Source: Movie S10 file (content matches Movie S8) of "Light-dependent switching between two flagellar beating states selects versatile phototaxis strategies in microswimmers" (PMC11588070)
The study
The authors combine high-speed imaging and modelling to ask how this single-celled swimmer, pulled by a flagellum at its front end, moves towards weak light and away from strong light.

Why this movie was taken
To watch the flagellum of one cell, held in place by micropipette aspiration, when light intensity is stepped up. Bright-field imaging, no fluorescent marker; colours are those of the cell (green organelles, red eyespot). In the paper medium light is about 100 lx and high light above 5,000 lx; for this condition the microscope light itself was changed, so image brightness changes with the stimulus. Single panel. Sampled at 200 fps, replayed 10x slower; printed clock 0 to 2.5 s. Scale bar 10 µm.

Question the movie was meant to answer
Does the flagellar beat change when light goes from medium to high, and if so how and how soon?

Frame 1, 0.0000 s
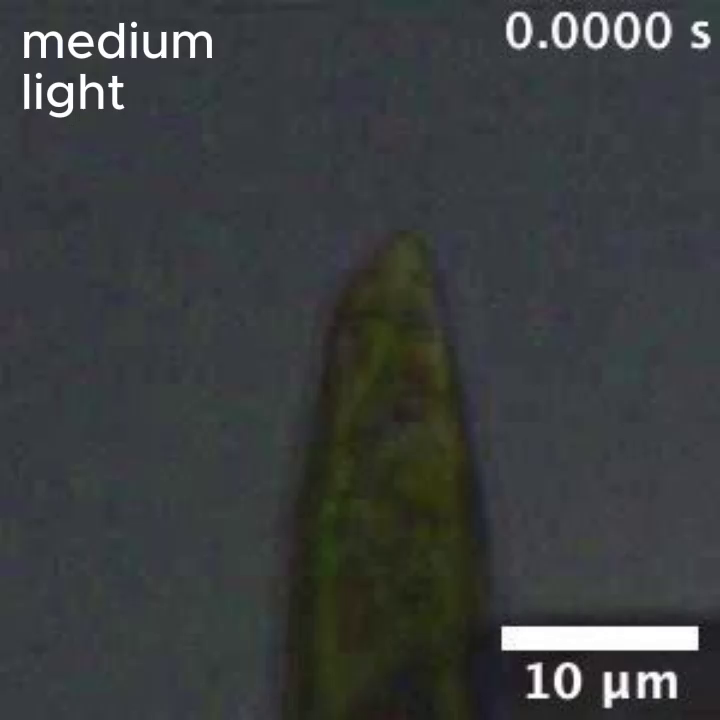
The organism is one *Euglena gracilis* cell held by a micropipette, with its tapered front end free in the medium. A single emergent flagellum normally arises from a pocket at this end, sweeps back beside the body in a looping, non-planar beat, and pulls the cell forward while it rolls. From other work, a swelling at the flagellar base contains photoactivated adenylyl cyclase, a blue-light-sensitive enzyme that makes cAMP and is needed for the step-up avoidance response. The eyespot is thought to shade this sensor once per roll, turning light direction into a rhythmic signal. Holding the cell restrains swimming and rolling, so a step in lamp intensity can test how the sensor and flagellum respond to brightness itself.

The cell is now in medium light, about 100 lx, which it should treat as tolerable. Its front is extended and smoothly tapered, with chloroplasts packed behind a paler tip; a dark pigmented patch roughly 7–9 µm behind the tip is probably the eyespot. The flagellum cannot be traced with confidence, probably because it is thin and the light is dim, so its absence from view does not mean it has stopped. One frame cannot give the beat; this is the baseline before the step.

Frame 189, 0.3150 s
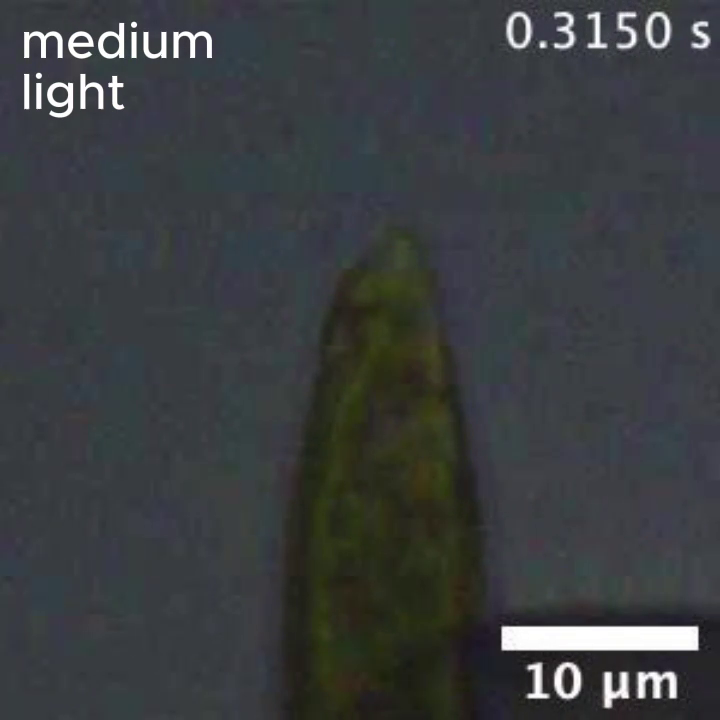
The cell holds a steady posture through the first third of a second in medium light while its flagellum keeps beating. The front stays extended and tapered, with no rounding or bending, so the pellicle strips are not sliding enough to produce visible euglenoid movement, and neither the pipette's hold nor this light has set off a shape change. The probable eyespot stays about 7 µm behind the tip and on the same side, showing that the pipette is preventing the roll. The photosensor should therefore see nearly constant light, without the usual once-per-roll shading.

The flagellum is too thin and dim to trace as a line, but it leaves a rhythm: a faint flicker about 38 times a second, running obliquely across the front from just behind the apex on one side to the opposite flank about 5 µm back. This is probably the flagellum crossing over the body once per stroke. The tip and the body behind it shift together, so those small movements belong to the holding apparatus and cannot be read as recoil. The waveform is still hidden, and over this short interval the flicker only just exceeds the noise.

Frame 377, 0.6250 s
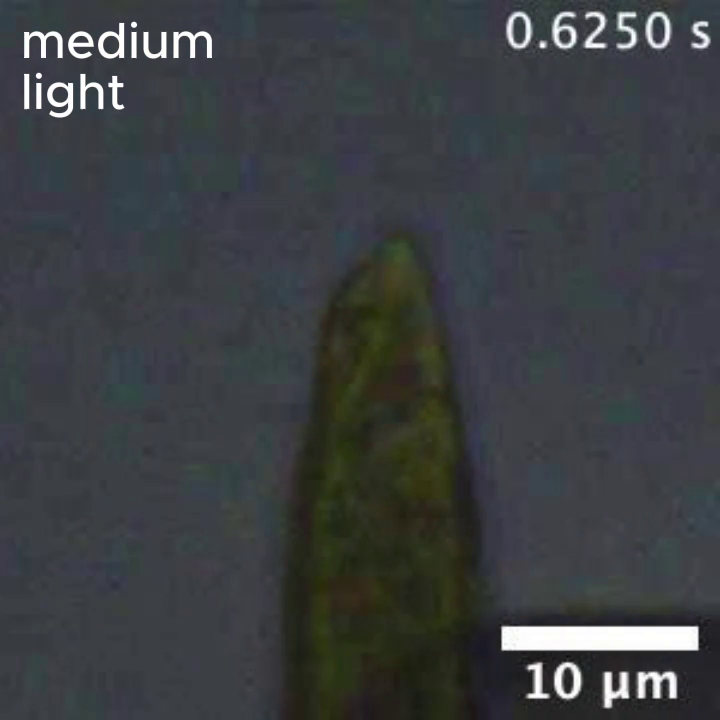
The cell holds its medium-light state to 0.625 s, with the flagellum beating steadily and no visible response. Its front stays extended, and the small differences at the tip come and go without building into a bend or contraction. The lopsided apex, with a shoulder on one side, also persists, so it is a lasting feature of this cell's held front. It may be where the canal carrying the flagellum opens, since in *Euglena* that opening lies just beside the apex.

The reddish patch about 7 µm behind the tip keeps its place, so the cell still is not rolling. A second dark reddish area persists about 4–5 µm behind the tip, on the shouldered side, which makes the eyespot assignment less than certain, though the deeper, more compact patch remains my choice.

The flagellum still cannot be drawn as a line, but the oblique flicker across the front continues at about 38 Hz and now stands well clear of the noise. It starts just behind the apex on the shouldered side and reaches the opposite flank. The medium-light beat is therefore regular and unhurried by the hold; basal cAMP may help keep it going, but that is a guess.

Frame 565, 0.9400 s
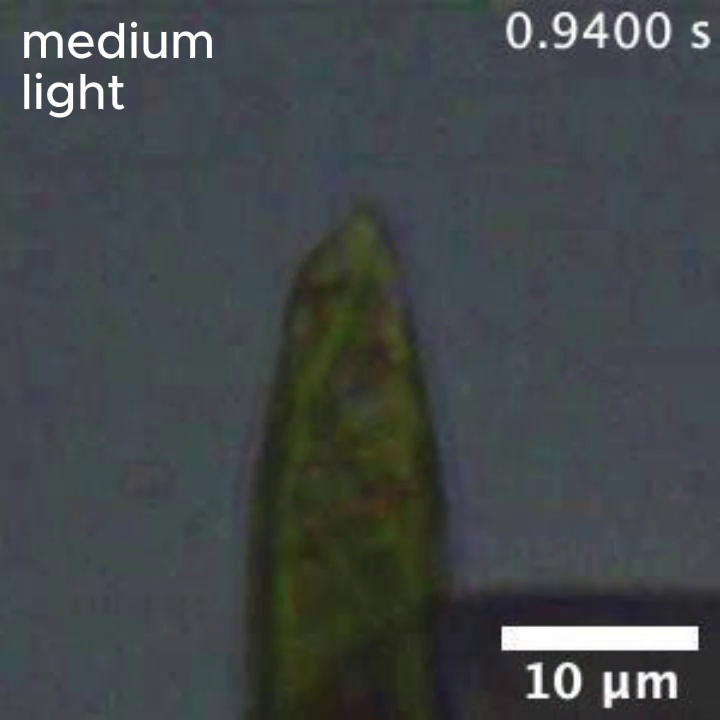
The flagellum keeps its medium-light beat and, from 0.900 s, can be seen through line tracings, presumably the authors' own. It makes compact loops on both flanks just behind the apex, the one on the shouldered side usually nearer the tip. These are probably the visible parts of a single flagellum that crosses over the body between them, along the oblique line that flickers at about 38 Hz through this interval too. This is the swept-back swimming beat, already running before the step is announced.

The light has begun to rise, although the label still reads medium: the medium brightens gradually from about 0.88 s and is roughly 10% brighter by 0.94 s. Because the microscope lamp is the stimulus, any later latency should not be timed from the label alone.

The held front shifts about 2 µm sideways and 1–1.5 µm forward, and the pipette edge moves forward too. Tip and body move together and the taper is unchanged, so this is a shift of the apparatus or stage, not elongation or pellicle sliding. The probable eyespot remains 7–8 µm behind the tip on the same side, so the cell has not rolled. A paler zone just behind it could be the reservoir.

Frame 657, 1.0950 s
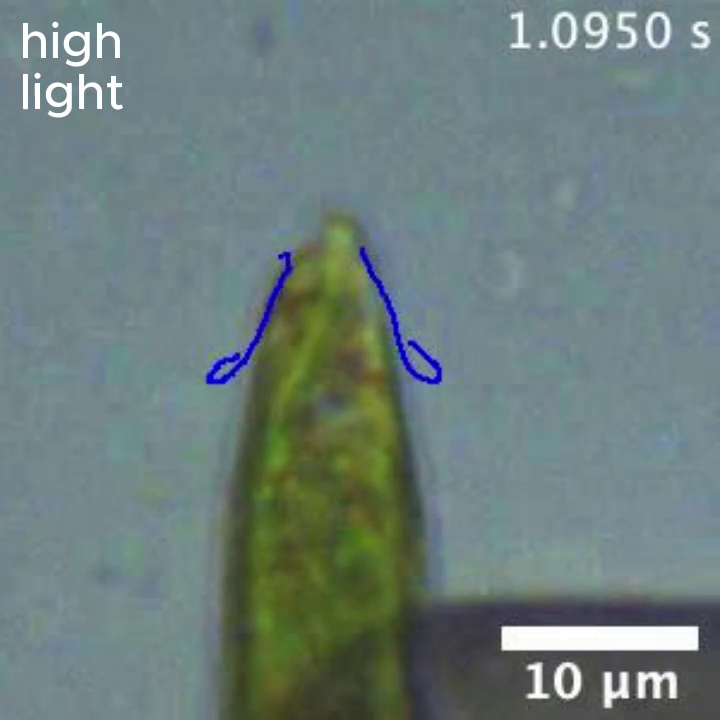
The flagellum goes on beating in its swimming mode across the label change at 1.000 s, while the light climbs to roughly twice its starting brightness on screen. Its tracings form loops about 3 µm across on both flanks just behind the apex, then tilt and trail backward before small loops return near the tip. Trailing shapes occur on both sides of the label: they lie close against the flanks at 0.960 and 0.990 s, in medium light, and again near 1.040, 1.065 and 1.095 s. Five strokes in 0.135 s give about 37 Hz, the same rhythm as the earlier flicker across the front. The swept-back form at 1.095 s, hooked at its ends, is thus one stroke phase rather than a response.

The strokes may reach further back as the light rises, from about 7 µm behind the tip before the label changes to about 9 µm at 1.040 and 1.095 s. That could be an early effect, but better visibility in brighter light would give the same trend.

Any cAMP signal from the photosensor could already be building, which is a guess. The cell stays tapered and does not roll, and its continuing drift is shared with the pipette.

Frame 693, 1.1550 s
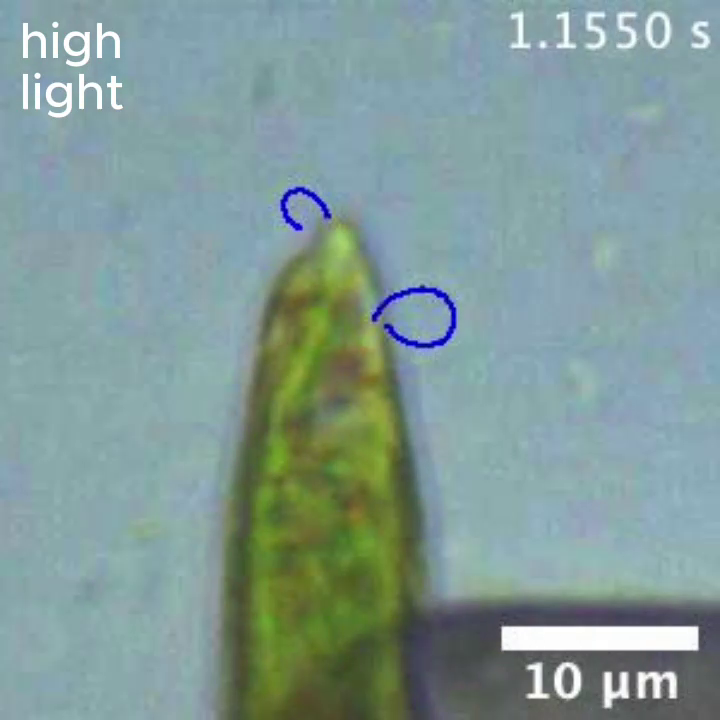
The flagellum completes more than two swimming strokes while the light goes on rising, with no change of mode. It lies back along both flanks at 1.095 s, restarts as small loops near the apex at 1.100 s, opens and widens them to about 1.110 s, and tilts them backward by 1.115 s. New small loops appear at 1.125 s, and the flagellum lies back again at 1.145 s, reaching about 10 µm behind the tip, before restarting at 1.150 s. Small loops therefore return every 25 ms, a beat of about 40 Hz, little different from the roughly 38 Hz in medium light.

The loops on the two flanks sit at different distances from the apex, nearer the tip on the shouldered side, which fits one flagellum making a three-dimensional bend around and over the front. In *Euglena* this looping beat is called the spinning lasso (PMC8075587). Dynein-driven bends probably travel from base to tip, producing the pull that the pipette now resists.

At 0.16 s after the label the swept-back stroke is intact, so the cell has not yet responded in any way these frames show. The body neither contracts nor rolls.

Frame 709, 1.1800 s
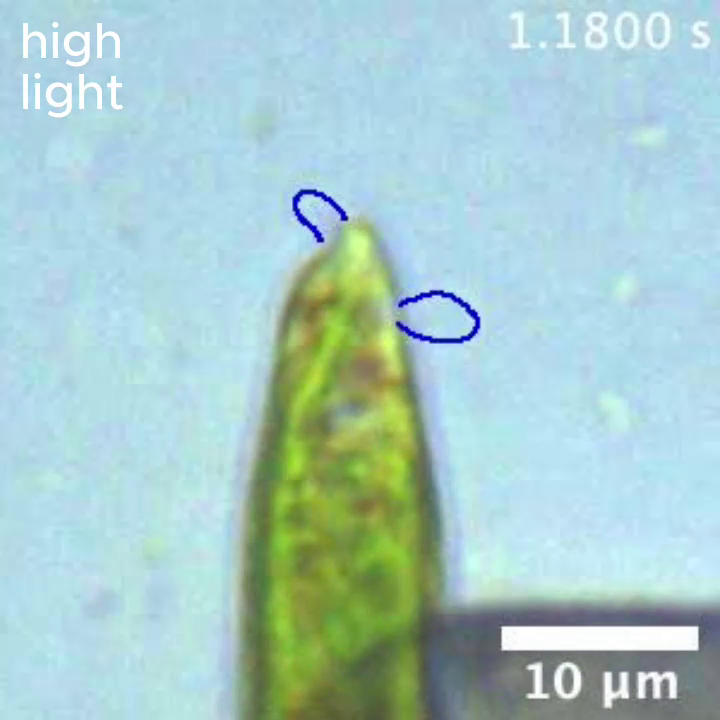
The flagellum completes about one more full swimming stroke just as the light rises most steeply. Open loops beside the front at 1.155 s widen at 1.160 s, tilt backward at 1.165 s and trail along both flanks by 1.170 s, about 8.5 µm behind the tip on one side. Small loops then appear near the apex at 1.175 s and grow by 1.180 s into nearly the starting form. New bends therefore seem to arise near the base and travel backward, as dynein-driven base-to-tip bending would produce, drawing fluid past the restrained cell.

This 25 ms cycle continues the rhythm of the preceding strokes, with swept-back phases at 1.095, 1.145 and 1.170 s. Brightness climbs by more than a third on screen between 1.155 and 1.180 s, much faster than in the slow ramp before, so this may be the strongest part of the stimulus and a better time zero than the label. The beat has not visibly changed in mode or timing. Any cAMP signal may still be building, but that is a guess. The body neither contracts nor rolls; its small sideways shift is shared with the pipette.

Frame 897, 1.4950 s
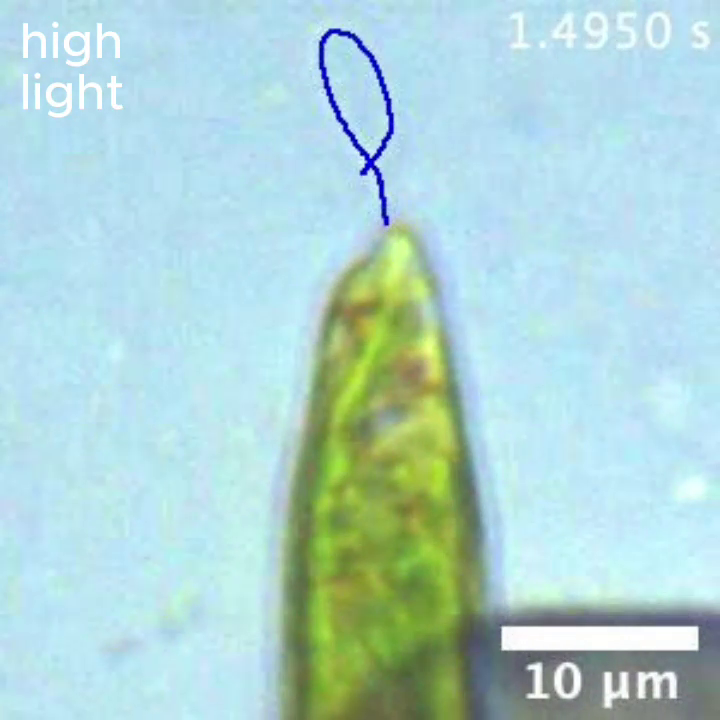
The flagellum switches beating mode between about 1.295 and 1.335 s, the first convincing response to brighter light. Through 1.275 s it makes ordinary strokes, trailing back along both flanks every 25–28 ms, and at 1.285–1.290 s it still begins one with loops on both sides. Then the loop on the shouldered side swings up to reach 3–4 µm ahead of the tip while the opposite loop shrinks; by 1.335 s the whole visible flagellum lies ahead of the apex. It stays there, its reach growing from about 5 µm to 10 µm by 1.495 s. The changeover thus takes one or two beats, and the new beat takes several more to extend fully.

The flagellum also slows. Its forward loop sweeps toward the unshouldered side about every 32 ms from 1.380 s, a beat of about 31 Hz instead of nearly 40.

The switch starts about 0.3 s after the label but only 0.1 s after the steep brightening ends. In other work cAMP changes are detectable within 100–200 ms of a light change (PMC13024336), so photoactivated cyclase is fast enough, though untested here. In the paper's free-swimming cell, a similar change to beating ahead of the front accompanies turning. The held body neither contracts nor rolls; its sideways shift is shared with the pipette.

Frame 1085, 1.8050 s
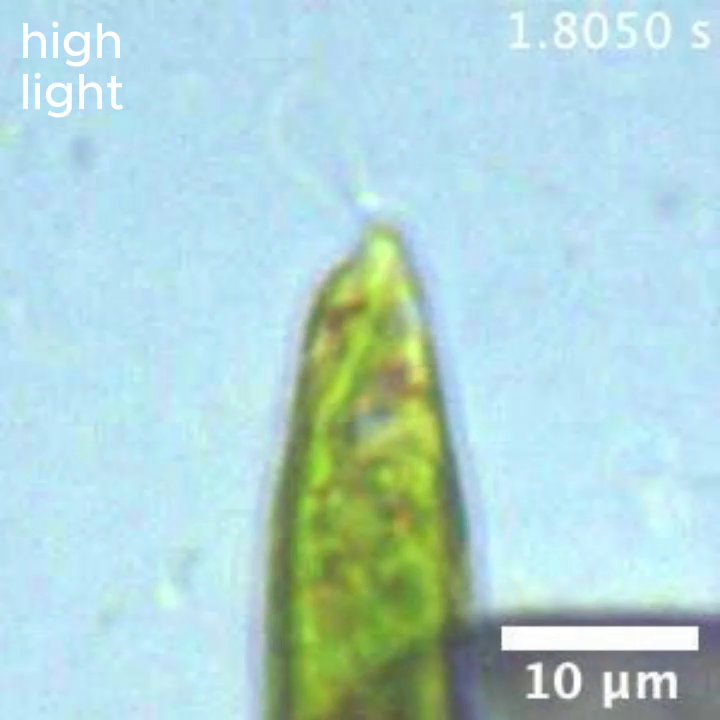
The flagellum keeps its forward, high-light beat, so the switch is a sustained change lasting at least 0.45 s. Each stroke raises a loop up to about 10 µm ahead of the apex, tips it toward the unshouldered side, flattens it into a hooked curve such as that at 1.545 s, and builds a new loop from the shouldered side. After the line tracing ends at 1.560 s, the flagellum itself is faintly visible ahead of the apex and repeats this cycle: loops or diverging strands recur near 1.650, 1.680, 1.715, 1.745, 1.775 and 1.805 s. This independently supports the traced posture, and no swept-back stroke appears along the flanks.

The flagellum makes about ten strokes in 0.31 s, or about 32 Hz, so dynein-driven bending continues at a modestly lower rate than before the switch. The response is a redirected waveform with slight slowing, not an arrest. Sustained cAMP elevation could hold the altered beat, but that remains a guess.

The body stays tapered and the probable eyespot stays about 7.5 µm behind the tip, so neither contraction nor rolling accompanies this response; the cell's drift, up to about 5 µm sideways, is shared with the pipette.

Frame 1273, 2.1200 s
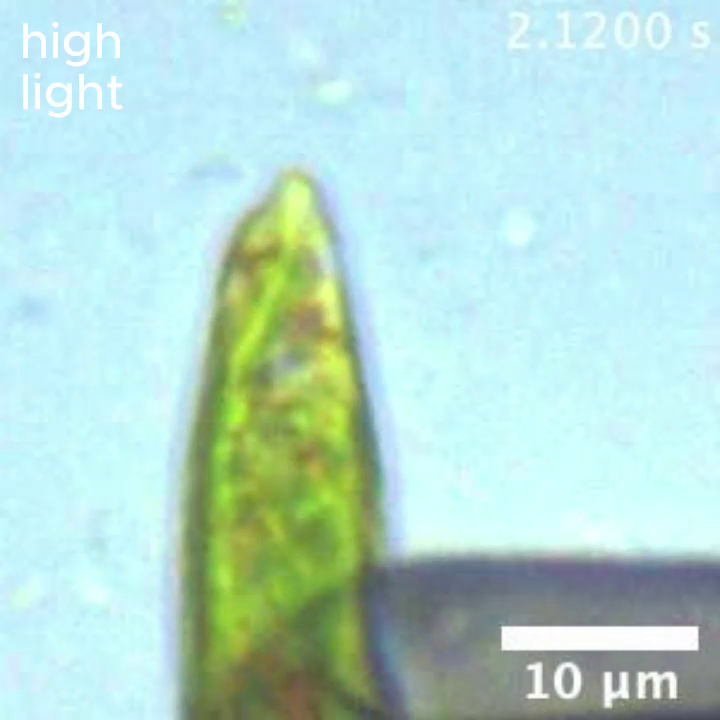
The flagellum keeps its forward beat, so the altered mode has now lasted at least 0.7 s and shows no sign of adapting back to swept-back strokes. Its clearest phase is an open loop about 7 µm ahead, tilted to the shouldered side, seen at 1.840, 1.870, 1.900, 1.930, 1.960, about 1.985, 2.015, 2.045, 2.075 and 2.105 s. Between loops only short bright fragments 2–4 µm ahead, or a strand across to the unshouldered side as at 1.945–1.950 s, can be seen. The fragments at 1.910, 1.965 and 2.120 s are thus the phase in which the flagellum points along the line of sight or leaves focus, not pauses. Ten strokes in about 0.3 s give about 34 Hz, so dynein-driven bending is steady.

The loop returns to the same side at each stroke because the cell cannot roll, and the strand then sweeps to the other side; the beat is three-dimensional rather than a fixed lean. In a free cell such an asymmetric forward beat could turn the front.

The light steps up slightly again between about 1.92 and 1.985 s and then holds. The beat does not visibly change with it, which suggests that the switch was already complete. The body neither contracts nor rolls, and its drift follows the pipette.

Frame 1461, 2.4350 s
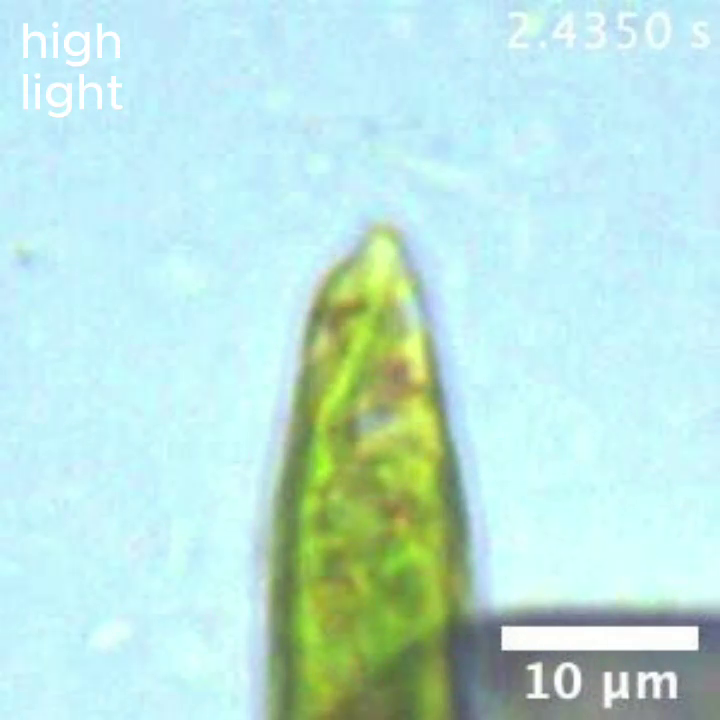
The flagellum stays in its forward, high-light beat almost to the end of the movie, so the altered mode has lasted about 1.1 s without visible adaptation. Loops on the shouldered side recur about every 30 ms, for example at 2.135, 2.165, 2.195, 2.225 and 2.255 s and again at 2.350, 2.380 and 2.410 s. That is about 33 Hz, showing no drift back toward the nearly 40 Hz of the swimming beat. The faint traces at 2.275 and 2.330 s are the out-of-focus phase between loops. One stroke is broader: at 2.310–2.320 s the flagellum opens a loop about 10 µm across ahead of the apex, then the usual compact loops return, so individual beats vary within the mode.

By 2.435 s a strand crosses about 4 µm ahead toward the unshouldered side, the part of each stroke in which the bend sweeps across the front.

A persistent change under steady light fits continued signalling, perhaps through cAMP, rather than a brief startle. The eyespot keeps its side and depth, so the cell has not rolled, and the tapered body has not contracted. The pipette moves with the cell by about 5 µm, so this drift is not swimming.

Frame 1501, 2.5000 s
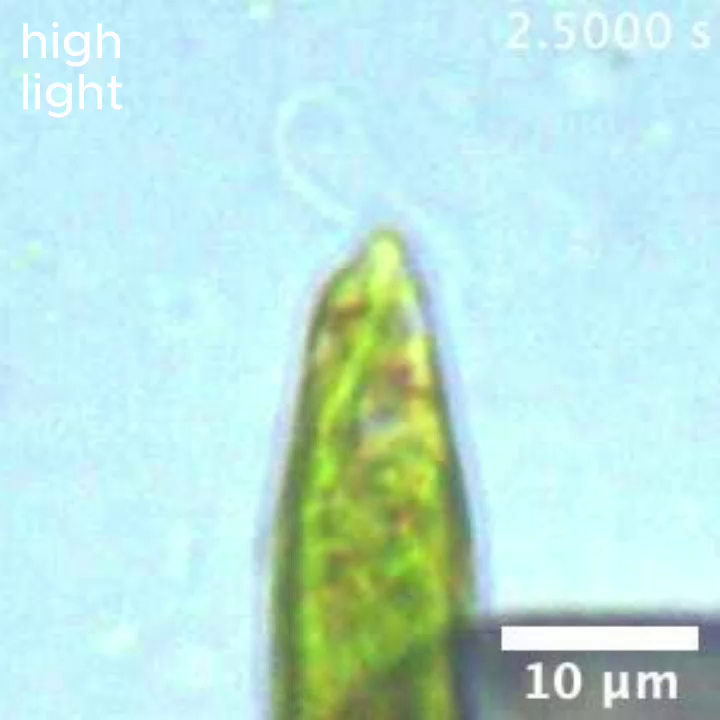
The flagellum is still in its altered high-light beat when the movie ends, about 1.2 s after the switch. These last frames hold two full strokes: a loop rises on the shouldered side at 2.440 s, narrows into two strands about 7 µm ahead at 2.445 s, breaks into short fragments by 2.455 s, and returns as a loop at 2.470 s. The next stroke sends a strand across to the unshouldered side at 2.490–2.495 s and ends in an open loop at 2.500 s. The 30 ms repeat is about 33 Hz, so dynein is driving a fast beat, about 15% slower than the swimming beat, and the flagellum is far from arrest.

Neither stroke contains a swept-back phase. The loop appears on one side and the strand on the other in each cycle, so the bend is still three-dimensional.

The answer is yes: the waveform moved ahead of the cell and slowed slightly, starting roughly 0.3 s after the label and 0.1 s after the steepest brightening, and it persisted while the body neither rolled nor contracted. A similar forward beat accompanies turning in the paper's free-swimming cell. Control by cAMP remains an inference.

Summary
*Euglena* swims by beating one flagellum, which emerges at its front end. From other work, a photoactivated cyclase near the flagellar base makes cAMP in blue light, and knocking it down removes the step-up response (PMC13024336). The eyespot shades this sensor as the cell rolls. Here the pipette stops the roll, so the sensor probably sees brightness without that rhythm.

In medium light the flagellum is too faint to draw, but it flickers across the cell front at about 38 Hz. Light rises slowly from about 0.88 s, steeply from 1.15 to 1.19 s, and slightly again near 1.95 s. Tracings from 0.900 to 1.275 s show the swimming beat: loops open beside the front and trail back along the flanks about every 26 ms. From about 1.295 s the loop on one side swings forward, and by 1.335 s the whole visible flagellum beats ahead of the apex. It stays there to 2.500 s, reaching 5–10 µm, at about 31–34 Hz. The body neither contracts nor rolls.

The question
Yes, the beat changes. The flagellum goes from loops swept back beside the body to loops thrown forward of the apex, and its frequency falls by about 15%, from roughly 38 to 33 Hz. The change starts about 0.3 s after the label, 0.4 s after the first brightening and 0.1 s after the steep rise ends, and is complete within one or two beats. No swept-back stroke appears afterward.

The light rose in stages, so no single latency can be given, and the medium-light waveform is seen only in the last 0.1 s before the label changes. One cell cannot prove that light was the cause, but the paper's step-down movie shows the reverse in another cell, from forward loops to flank loops about 0.3 s after dimming began. In its free-swimming cell, a forward beat accompanies turning.

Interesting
1. The flagellum beats on for about eleven cycles after the label, four of them after the steep rise, before switching. A messenger such as cAMP, which changes detectably within 100–200 ms of a light change (PMC13024336), may need to reach a threshold. I am fairly sure of the delay and unsure of the cause. Varying step size, with a fast separate blue lamp and cyclase knockdown, would test it.

2. The forward beat persists about 1.2 s, nearly forty strokes, without rolling. Sustained brightness alone may therefore hold it, without rhythmic eyespot shading. I am confident of the persistence, but adaptation could be slower. Longer recordings and eyespot-deficient mutants would test this.

3. The body stays extended while the flagellum changes. Flagellar and pellicle responses may be controlled separately, or have different thresholds or delays, though the pipette could suppress contraction. I am sure of the stable shape, unsure of its meaning. Imaging flagellum and pellicle together in free cells, over longer and stronger exposures, would separate these.

